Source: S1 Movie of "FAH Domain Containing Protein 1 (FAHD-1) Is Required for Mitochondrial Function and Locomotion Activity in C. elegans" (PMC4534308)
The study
The authors examine a C. elegans deletion mutant, fahd-1(tm5005), backcrossed six times to wild type. The gene is the worm homolog of human FAHD1, a mitochondrial oxaloacetate decarboxylase. They test what it does for reproduction, mitochondria, movement and lifespan.

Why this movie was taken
It is part of the description of locomotion, and is paired with a second movie of wild-type worms. It shows the fahd-1(tm5005) mutant on an NGM agar plate without bacteria, at 20°C. The related body-bend counts used 4-day-old hermaphrodites; the age in this movie is not stated. It is a single-panel transmitted-light view; no fluorescent marker is mentioned, and the colours report nothing. Frame interval, total duration and scale are not given. Of 1278 frames only about 424 are distinct, so many are repeats.

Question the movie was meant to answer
How does a fahd-1(tm5005) worm move on agar without food?

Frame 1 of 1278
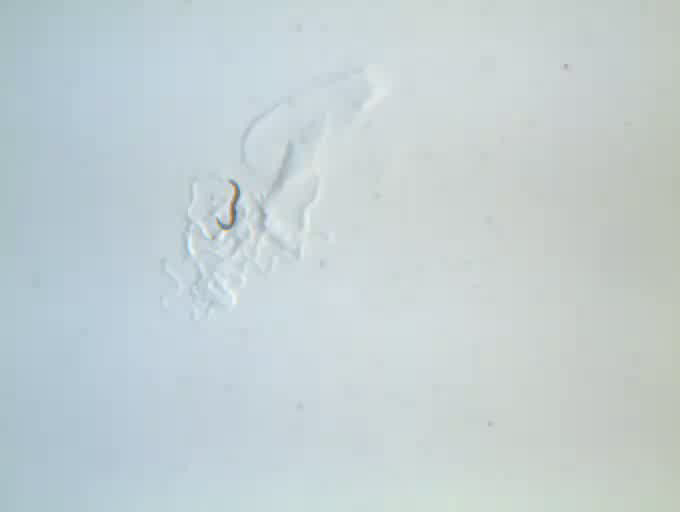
A single worm, by the source a fahd-1(tm5005) mutant, lies on bare agar, where it crawls by passing bends along its body. In C. elegans generally, cholinergic motor neurons contract the body-wall muscle on one side while GABAergic neurons relax the other. Stretch feedback helps carry each bend backward from the head, and the thin water film presses the worm into a groove, so that the wave becomes forward thrust. Interneurons choose between forward runs, reversals and turns, and without bacteria wild-type worms usually search locally at first, then disperse.

The mutant lacks a mitochondrial enzyme that decarboxylates oxaloacetate, so the movie asks whether altered mitochondrial metabolism disturbs this system, either through muscle energy supply or through the circuit that sets the rhythm.

At this moment the body holds opposing bends, a shallow S ending in a much tighter hook, so dorsal and ventral muscles are contracting in different segments and the worm is not limp or rod-straight. Winding grooves crowd the agar around it, probably its own tracks from repeated turning in a small area, although the broader smear beside them may come from the transfer. One still posture cannot show head, direction, speed or any defect.

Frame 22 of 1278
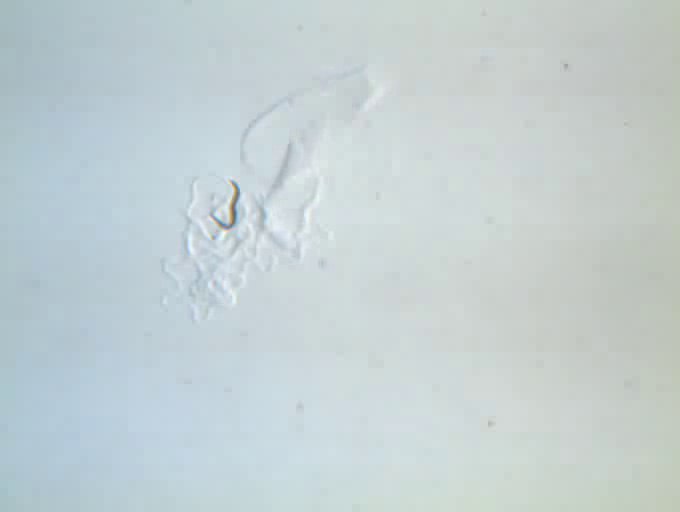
The worm changes the curvature of one end while most of its body stays in place, so this is local bending rather than crawling. The hooked end unrolls: its curled tip reaches outward and the rounded hook becomes a V with a nearly straight arm. Most of this happens in the first half of the interval, and then the posture holds. The opposite end barely shifts, and the shallow bend between them persists.

To uncurl, the muscle on the inside of the hook must relax while the outer side shortens or the elastic cuticle springs back. The mobile end is probably the head, since head and neck muscles have their own motor neurons and can swing while the trunk is still, but tail movement or the start of a reversal could look similar. No bend clearly travels along the trunk, so nothing yet generates thrust. Wild-type worms also pause, so this does not by itself indicate a mutant defect.

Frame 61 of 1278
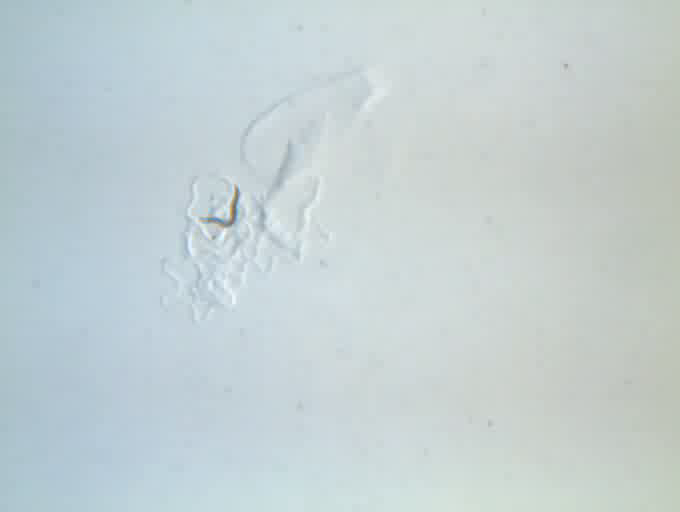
The worm now begins to crawl: it pushes out the end that uncurled earlier and draws the opposite end along behind. After little change at first, the leading arm swings outward and lengthens from about frame 41 to 55, then the posture holds. The sharp bend stays nearly fixed on the agar while body passes through it, so relative to the worm it shifts toward the trailing end. The leading arm, formerly almost straight, gains an opposite curve, so a new bend has formed ahead of the old one.

This sequence fits a forward wave, with muscle activity alternating between sides and the groove resisting sideways slip, and it strengthens the guess that the leading end is the head. A tail-led reversal remains possible. The trailing end leaves a faint groove where it lay, supporting the idea that the tracks are its own. The worm advances only a small fraction of its length, so the mutant can generate thrust, but this short bout cannot show whether its rhythm is slowed.

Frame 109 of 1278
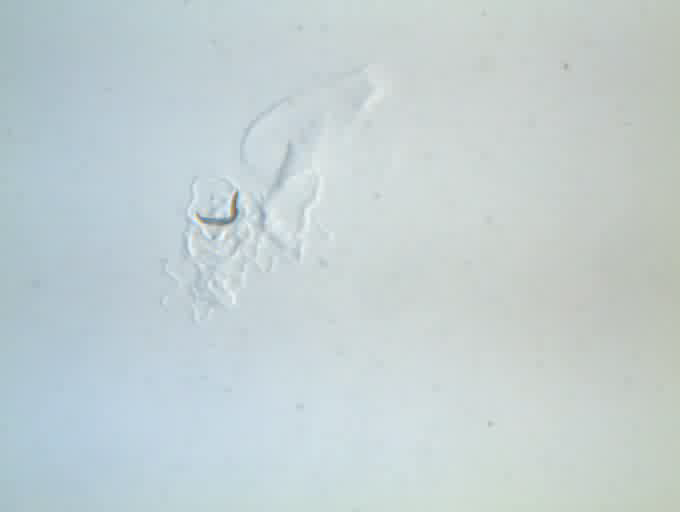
The worm keeps creeping forward and adds another bend at its leading end, so the motor circuit has switched drive to the other side of the neck muscles. For much of the interval the posture changes little. The leading tip then turns gradually, most clearly just before the current frame, towards the same side as the older sharp bend. The trailing end withdraws along its groove by about a tenth of a body length, which again fits forward crawling with the probable head in front.

The opposite curve noted earlier does travel backward relative to the worm, from close behind the head to about a quarter of the way along the body, but it fades as it goes, leaving a U with a nearly straight middle. The older sharp bend shifts tailward too, from just before mid-body to just behind it. The forward-wave reading therefore holds, although the outward bend reaches the trunk only weakly. Weak muscle drive, poor handover between segments or simply a shallow outward half-cycle during a turn could each explain this. Wild-type worms also slow and turn, and repeated frames prevent any estimate of rate.

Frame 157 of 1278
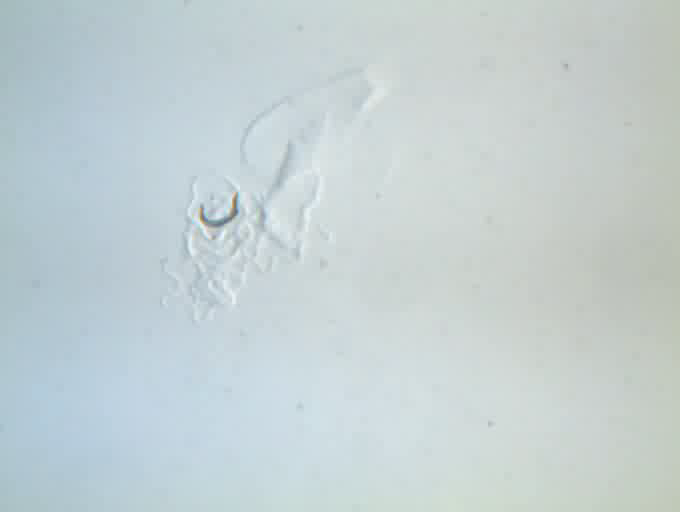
The worm is deepening its turn more than it is crawling, because muscle activity on one side now extends from the probable head into the trunk. The leading end curls steadily inward. The middle, nearly straight before, bows outward to join the old corner in one rounded U, while the trailing tip barely moves.

The newer front bend has therefore spread backward, which weakens my suggestion that the trunk was failing to take over drive from the neck. Probably motor neurons on the inner side excite muscle in successive segments while the outer side relaxes, helped by stretch feedback. Because the bends now add up on one side rather than alternate, little thrust results, and the animal reorients with almost no advance. In wild-type worms without food, such turns are part of local search, so this posture fits exploratory steering as well as a sluggish, incomplete wave. It does not reveal whether the missing mitochondrial enzyme is responsible.

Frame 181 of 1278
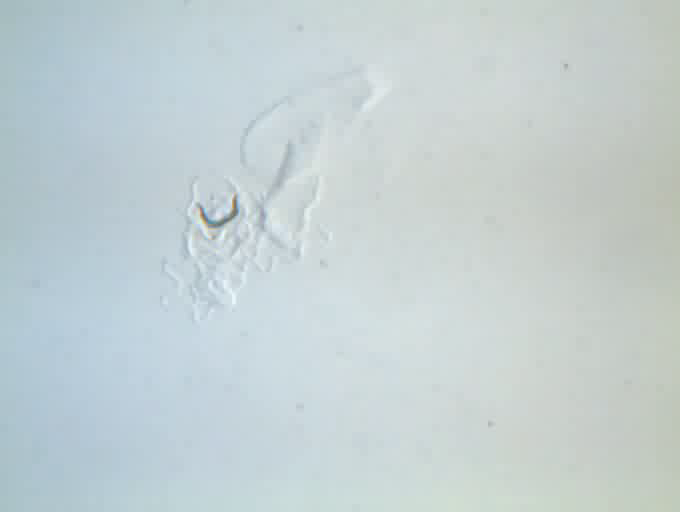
The worm stops tightening its turn and swings the probable head back outward, so drive in the front segments is changing sides. The leading arm, which curled inward before, straightens and splays away from the trailing arm, mostly in the later part of the interval. The inward bend does not vanish. It persists as a distinct corner behind the straightened arm, and the trunk between it and the older corner flattens.

Probably the inner neck muscles are relaxing while the outer ones begin to shorten, as the segments just behind still hold the earlier contraction. That front-to-back delay is what a forward wave needs, so the one-sided curl I described looks more like one half of a slow head swing than a committed turn. No clear opposite curve has formed yet, though, and elastic recoil of the cuticle could also open the arm.

The trailing tip barely moves, so alternation at the front still yields almost no thrust. This fits either sluggish propulsion or exploratory head movement.

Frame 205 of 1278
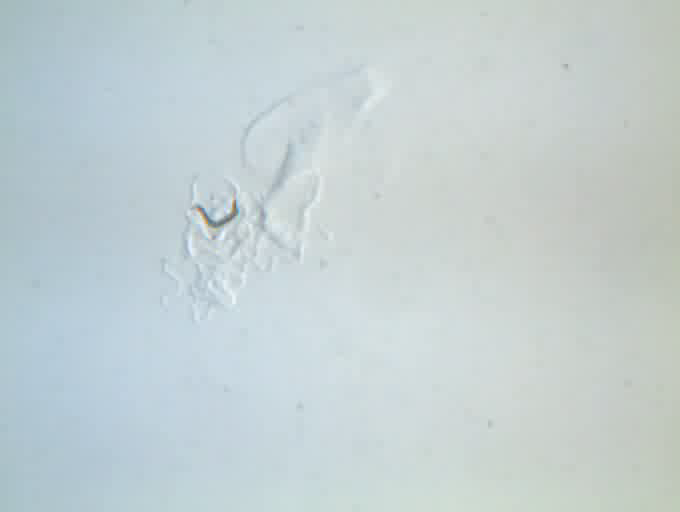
The worm completes the switch of muscle drive at its probable head: the leading tip, which had only straightened, now bends outward, opposite to the curve just behind it. The hook is clear by about frame 193 and changes little afterwards. This weakens the idea that cuticle recoil alone opened the arm, since recoil would straighten the body rather than carry it into reverse curvature. Probably the outer head and neck muscles are now contracting while the inner ones relax.

Behind the head, the earlier inward bend persists as a sharper corner, so neighbouring segments hold opposite phases, as a forward wave requires. The trailing tip also draws back slightly along its groove, which suggests that this alternation is yielding a little thrust. Head alternation is therefore intact in this mutant animal, and the earlier curl reads better as half of an undulation than as a committed turn. Whether the new bend will travel into the trunk is not yet visible.

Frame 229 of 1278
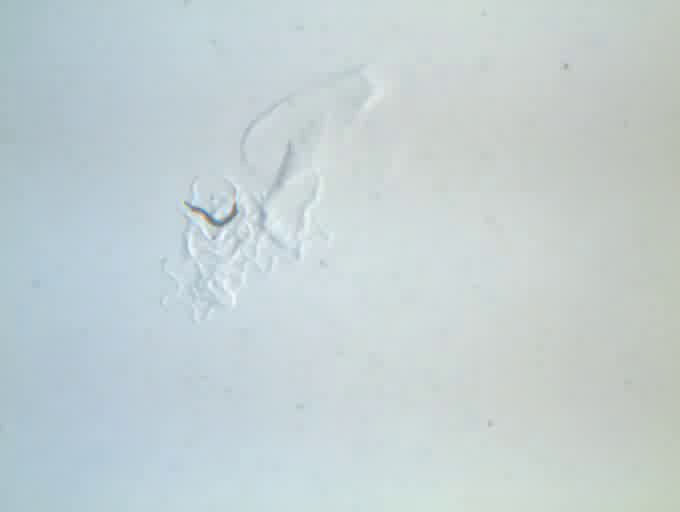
The worm turns its head swing into a short forward push: the probable head extends past the outward hook formed earlier, so that hook now lies as a shoulder a little behind the tip. The shoulder stays at almost the same place on the agar while body slides through it. Relative to the worm, the bend has therefore moved backward, as in a forward crawling wave. Most of the extension comes in one early step, followed by only slight further reach.

Probably the motor neurons of the first segments behind the head have taken over the outer-side drive, while the groove resists sideways slip. The next bend, towards the other side, rounds from a corner into a smoother curve, giving a shallow S with opposing muscle sides active along the trunk. This answers the question left open earlier: handover from head to anterior body works at least here. The trailing end moves very little, so net advance remains small. Some of the reach could also be simple straightening of the head, and neither reading isolates an effect of the mutation.

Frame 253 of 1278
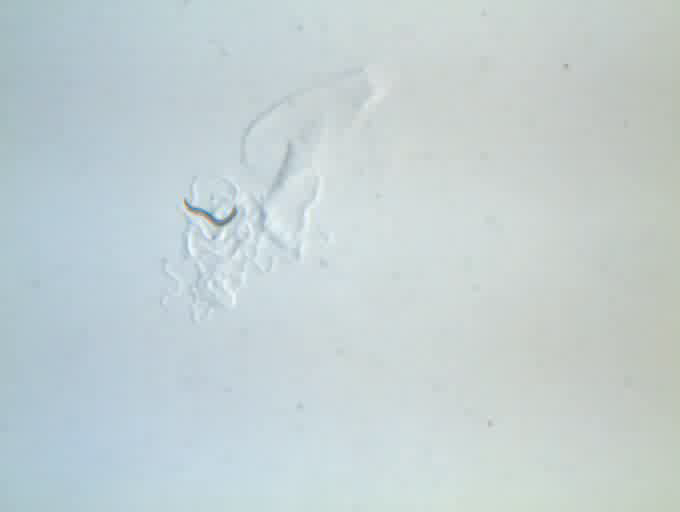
The worm starts the next half-cycle of its undulation: drive at the probable head switches back to the original side, so the tip turns up towards the same side as the main trunk bend. The turn is gradual and clearest late in the interval. The earlier outward bend survives as a shallow shoulder behind it, so the body now carries three alternating bends and a fuller S.

The trailing end meanwhile withdraws a short way, leaving its groove empty, so the whole body is being drawn forward rather than only the head swinging. This weakens the alternative I gave last time, that the reach was mere straightening of the head. Probably the neck motor neurons have reversed sides while segments farther back keep their earlier phase, and the groove turns that offset into thrust.

Head rhythm and its coupling to the trunk therefore work in this animal. The step is still only a small fraction of body length, and the cause of such small advances remains open.

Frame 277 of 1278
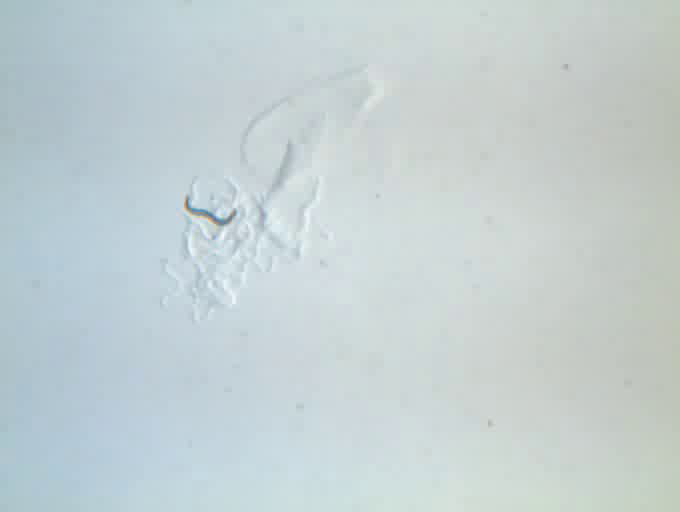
The worm carries its new half-cycle from the tip into the neck, so muscle on the same side as the main trunk bend is now shortening over a longer stretch. The probable head, which had only begun to turn, stands nearly at right angles to the segment behind it. Most of this change comes in the first half of the interval, with slight further tightening. The shoulder and main trunk bend stay almost in place on the agar while the trailing arm shortens a little, so the body is still being drawn slowly through its bends.

The three alternating bends now form a clearer S, supporting the earlier view that head and trunk are coupled. Probably inner-side neck motor neurons keep exciting their muscle as the outer side is inhibited, and the more posterior segments hold the opposite phase. Bending at the neck is strong here, so a general inability to contract cannot explain the small advance; slow wave travel or exploratory steering still could.

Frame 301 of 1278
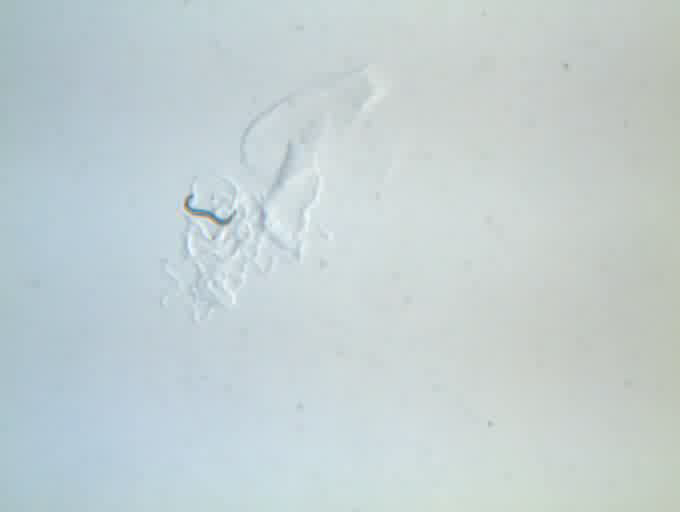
The worm prolongs the same half-cycle at its probable head instead of switching sides, so the front rounds from an upright neck into a hook. The tip curls gradually over the interval towards the inner side of the neck bend and now points back over the body. The shoulder and main trunk bend hold their places on the agar, but the body keeps sliding through them by about one-twentieth of its length. The length fed forward goes into the curling head, so the animal turns while it creeps.

Probably the inner-side head and neck motor neurons keep exciting their muscle while the outer side stays relaxed, and the grip of the groove holds the trunk's bends in place. In other work on *C. elegans*, thrust needs bends to travel backward, and here the front bend both deepens and shifts slightly tailward, as does the shoulder behind it. The tip also reaches the end of an older groove, which may be steering it.

Strong bending with little travel again argues against simple muscle weakness, but slow wave progression and exploratory steering both still fit.

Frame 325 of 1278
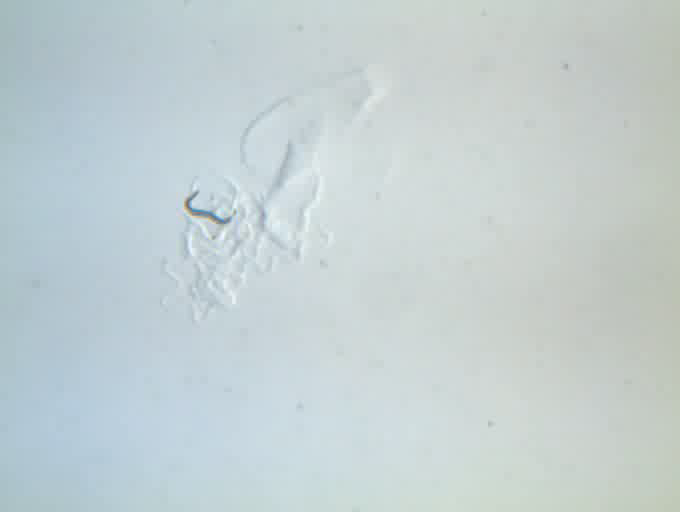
The worm ends the long one-sided contraction at its probable head and begins to swing back. The hook persists at first, then opens from about frame 317, as the tip unrolls and reaches outward into a nearly straight arm. The bend behind it stays tight, and the shoulder and main trunk bend barely move on the agar while the body slides forward through them by roughly one-twentieth of its length.

Probably the inner head muscles are relaxing while the outer ones start to shorten, with the neck still holding the earlier phase. The neck bend has also passed a little farther tailward along the body. This repeats the front-first straightening seen around frame 181, which led to a reversed bend and a small push. The hook I described as prolonged now looks more like a slow half-cycle than a locked turn. No opposite curve has formed at the tip, however, so cuticle recoil could also explain the opening.

The trailing end draws in too, although its thin tip is too faint to place exactly. Progress is therefore steady but slow, leaving slow wave travel and exploratory steering unresolved.

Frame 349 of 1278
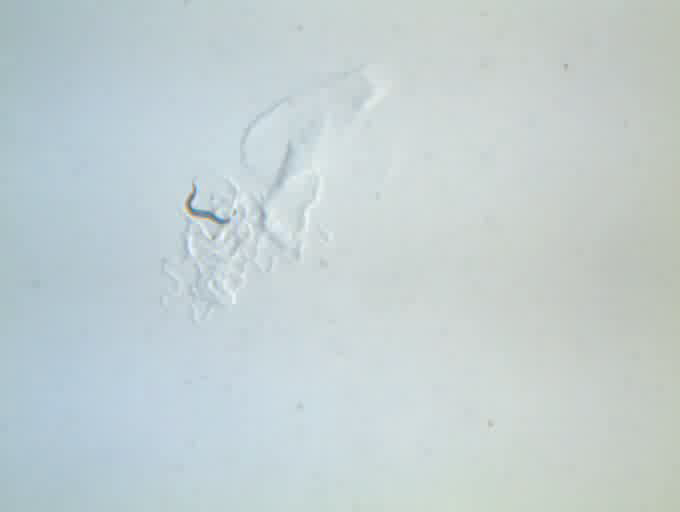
The worm completes its slow half-cycle and pushes its probable head forward. The front arm opens gradually, then from about frame 341 it lengthens and its tip bends outward, opposite to the curve behind it. That reversal weakens the recoil explanation from last time: outer head muscles are probably now contracting while the inner ones relax, as around frame 205.

The neck bend keeps its depth and its place on the agar as body feeds through it, so relative to the worm it has passed tailward, from about a fifth to nearly a third of the way along the body. The shoulder behind it remains as an opposite bend and also shifts back. The trailing end draws in slightly, so the swing yields some forward travel. A dark spot stays behind on the agar, so part of what I took for the faint tail tip may not have been worm.

The tip enters an older groove, which may guide it mechanically. Coupling of head reversal to thrust thus repeats in this animal, but the step is again small, and neither slow wave travel nor exploratory steering is excluded.

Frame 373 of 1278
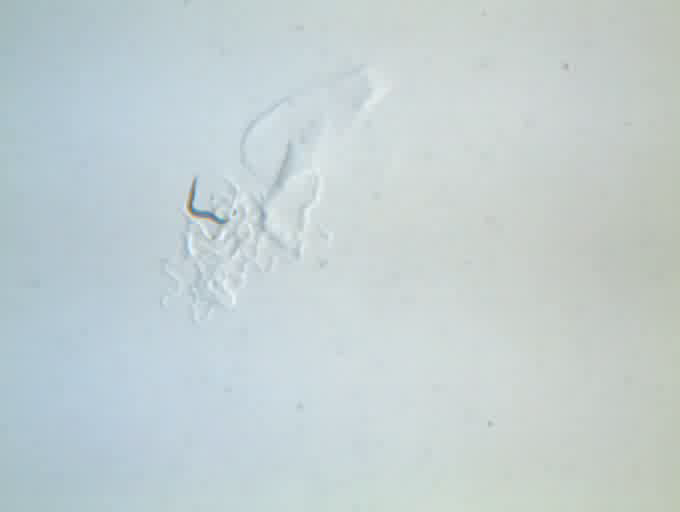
The worm pushes forward about a tenth of its length, a larger step than most so far, while its whole front third straightens, so the outward bend at the probable head fades instead of growing into the next full half-cycle. The S-shaped front arm becomes a nearly straight rod, mostly by about frame 361 with slight further straightening later. Behind it, the inward neck bend narrows to a sharp corner that lies nearer mid-body, while the trunk's shallow outward bend persists.

Two changes are probably combined: the tip's outer muscles relax, and the inner-side contraction leaves the neck but is taken up by the segments behind. The corner stays in place on the agar as body feeds through it, so the inward bend travels tailward along the worm, as a forward wave requires. Elastic recoil or guidance by the old groove could still help straighten the front.

The tip advances and the trailing end draws in by a similar amount, so this is real thrust and not only a head movement. The outward reversal I took as a completed half-cycle was shallow and brief, and faded before reaching the trunk, whereas the inward bend propagated well. Uneven bend amplitude fits a faltering rhythm, but also a turn biased to one side.

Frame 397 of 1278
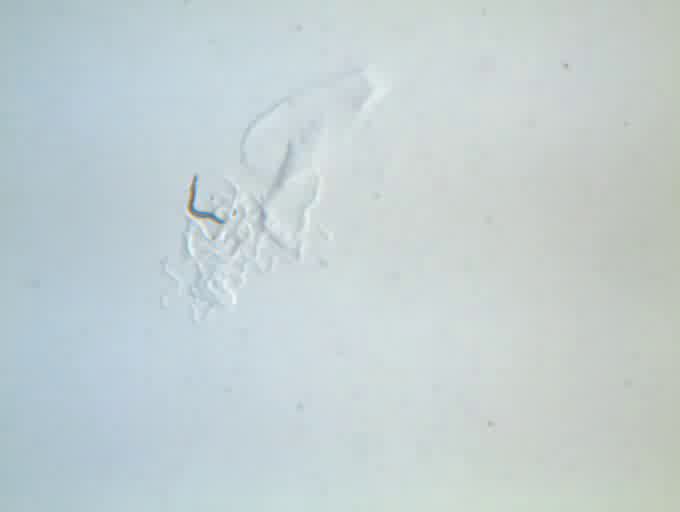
The worm nearly pauses: it holds its L-shaped posture and slides forward only slightly, with no new half-cycle starting at the probable head. The front third stays almost straight, its tip reaches marginally farther along the older groove, and the trailing end draws in by a similarly small amount. The corner keeps its place on the agar and rounds a little, so a short length of body has probably fed through it.

Muscle in the trunk is probably holding its earlier pattern, inner side at the corner and opposite side in the shallow bend behind, while the head motor neurons give little alternating drive. The matching shifts at both ends favour slow forward creep over simple elastic straightening, which weakens recoil as the full explanation for the straight front. The older groove may still be guiding the head. A lull this small fits a slowed rhythm or an ordinary pause, and does not point to the mutation.

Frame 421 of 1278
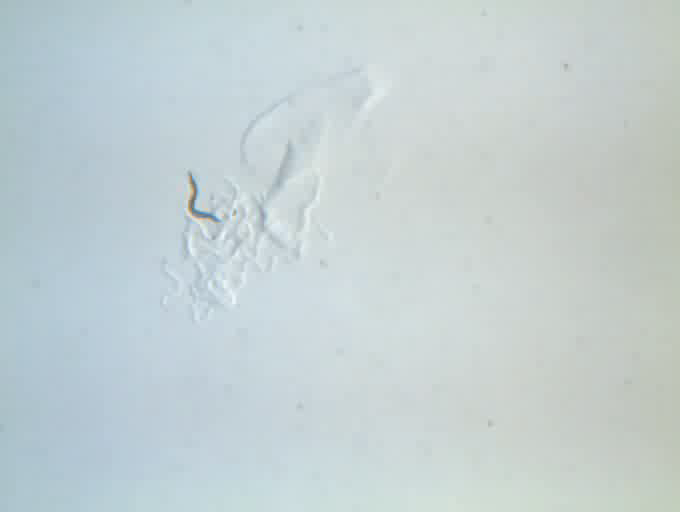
The worm ends its lull with a new half-cycle at the probable head, as muscle drive switches to the outer side. The front third, almost straight before, swings gradually outward throughout the interval. By the end it bows opposite to the corner behind it, restoring three alternating bends in a shallow S. Probably outer-side motor neurons now excite the head and neck muscle while the inner side is inhibited, and the trunk keeps its earlier phase.

The opposite curve spans much of the front arm, not just the tip, so neck segments appear to have joined in. The corner stays put on the agar, the tip reaches slightly farther and the trailing end withdraws a little, consistent with slow forward crawling. The lull was therefore a pause or slow phase, not a loss of rhythm.

The head now points onto agar with no visible track, so my suggestion that an older groove was guiding it looks doubtful. Advance remains small, with slow wave travel and exploratory steering both possible.

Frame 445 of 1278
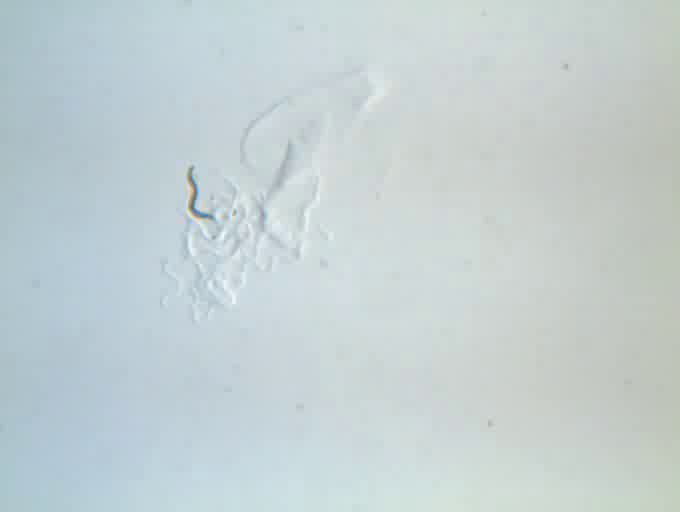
The worm carries its undulation forward by another half-cycle: muscle drive at the probable head switches back to the inner side while the segments behind it keep the outward bend. The tip, which had pointed outward, gradually turns toward the side of the main corner, most clearly late in the interval. The outward bow and the corner stay almost fixed on the agar as the front reaches farther and the trailing arm shortens, so body is feeding through both bends.

Relative to the worm, the bow has therefore moved tailward, away from the segments where it formed. That is firmer evidence of a propagating forward wave than the brief reversal that faded around frame 373. Probably the neck and anterior trunk motor neurons take over outer-side drive, helped by stretch feedback, as the head motor neurons alternate ahead of them.

The faltering is thus intermittent rather than a fixed failure of head-to-trunk handover. The advance is still only a small fraction of body length, and without a time scale or the wild-type movie it cannot be tied to the missing enzyme.

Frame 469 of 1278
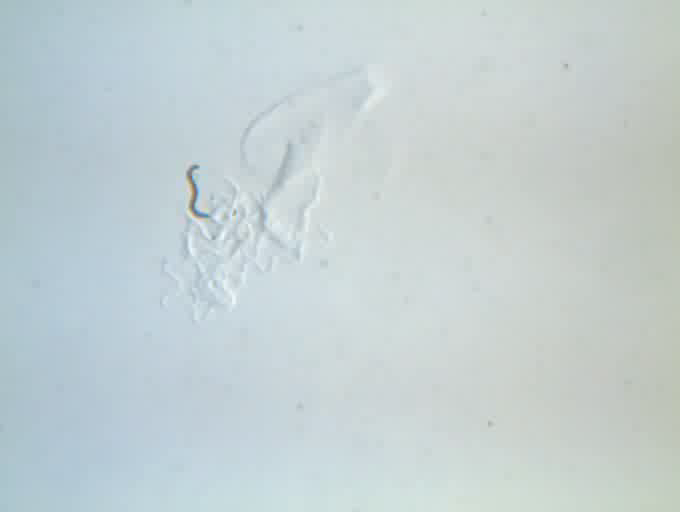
The worm deepens the half-cycle it had just begun at its probable head. The tip, only tilted before, curls gradually into a small hook towards the same side as the main corner, with the clearest bend late in the interval. Inner-side head motor neurons are probably still exciting their muscle while the outer side relaxes, and the segments behind hold the opposite phase. The outward bow and the corner keep their places on the agar, so the body retains three alternating bends.

The trailing end draws in slightly while the front gains almost no outward reach. The small length of body fed through the bends therefore seems to go into the curling head, and the animal steers more than it advances. This resembles the deepening around frames 277 to 301, where the head curled further before switching sides. That recurrence fits a slow head rhythm with preserved bending strength, but also repeated exploratory steering. Whether the new bend will pass tailward is not yet visible.

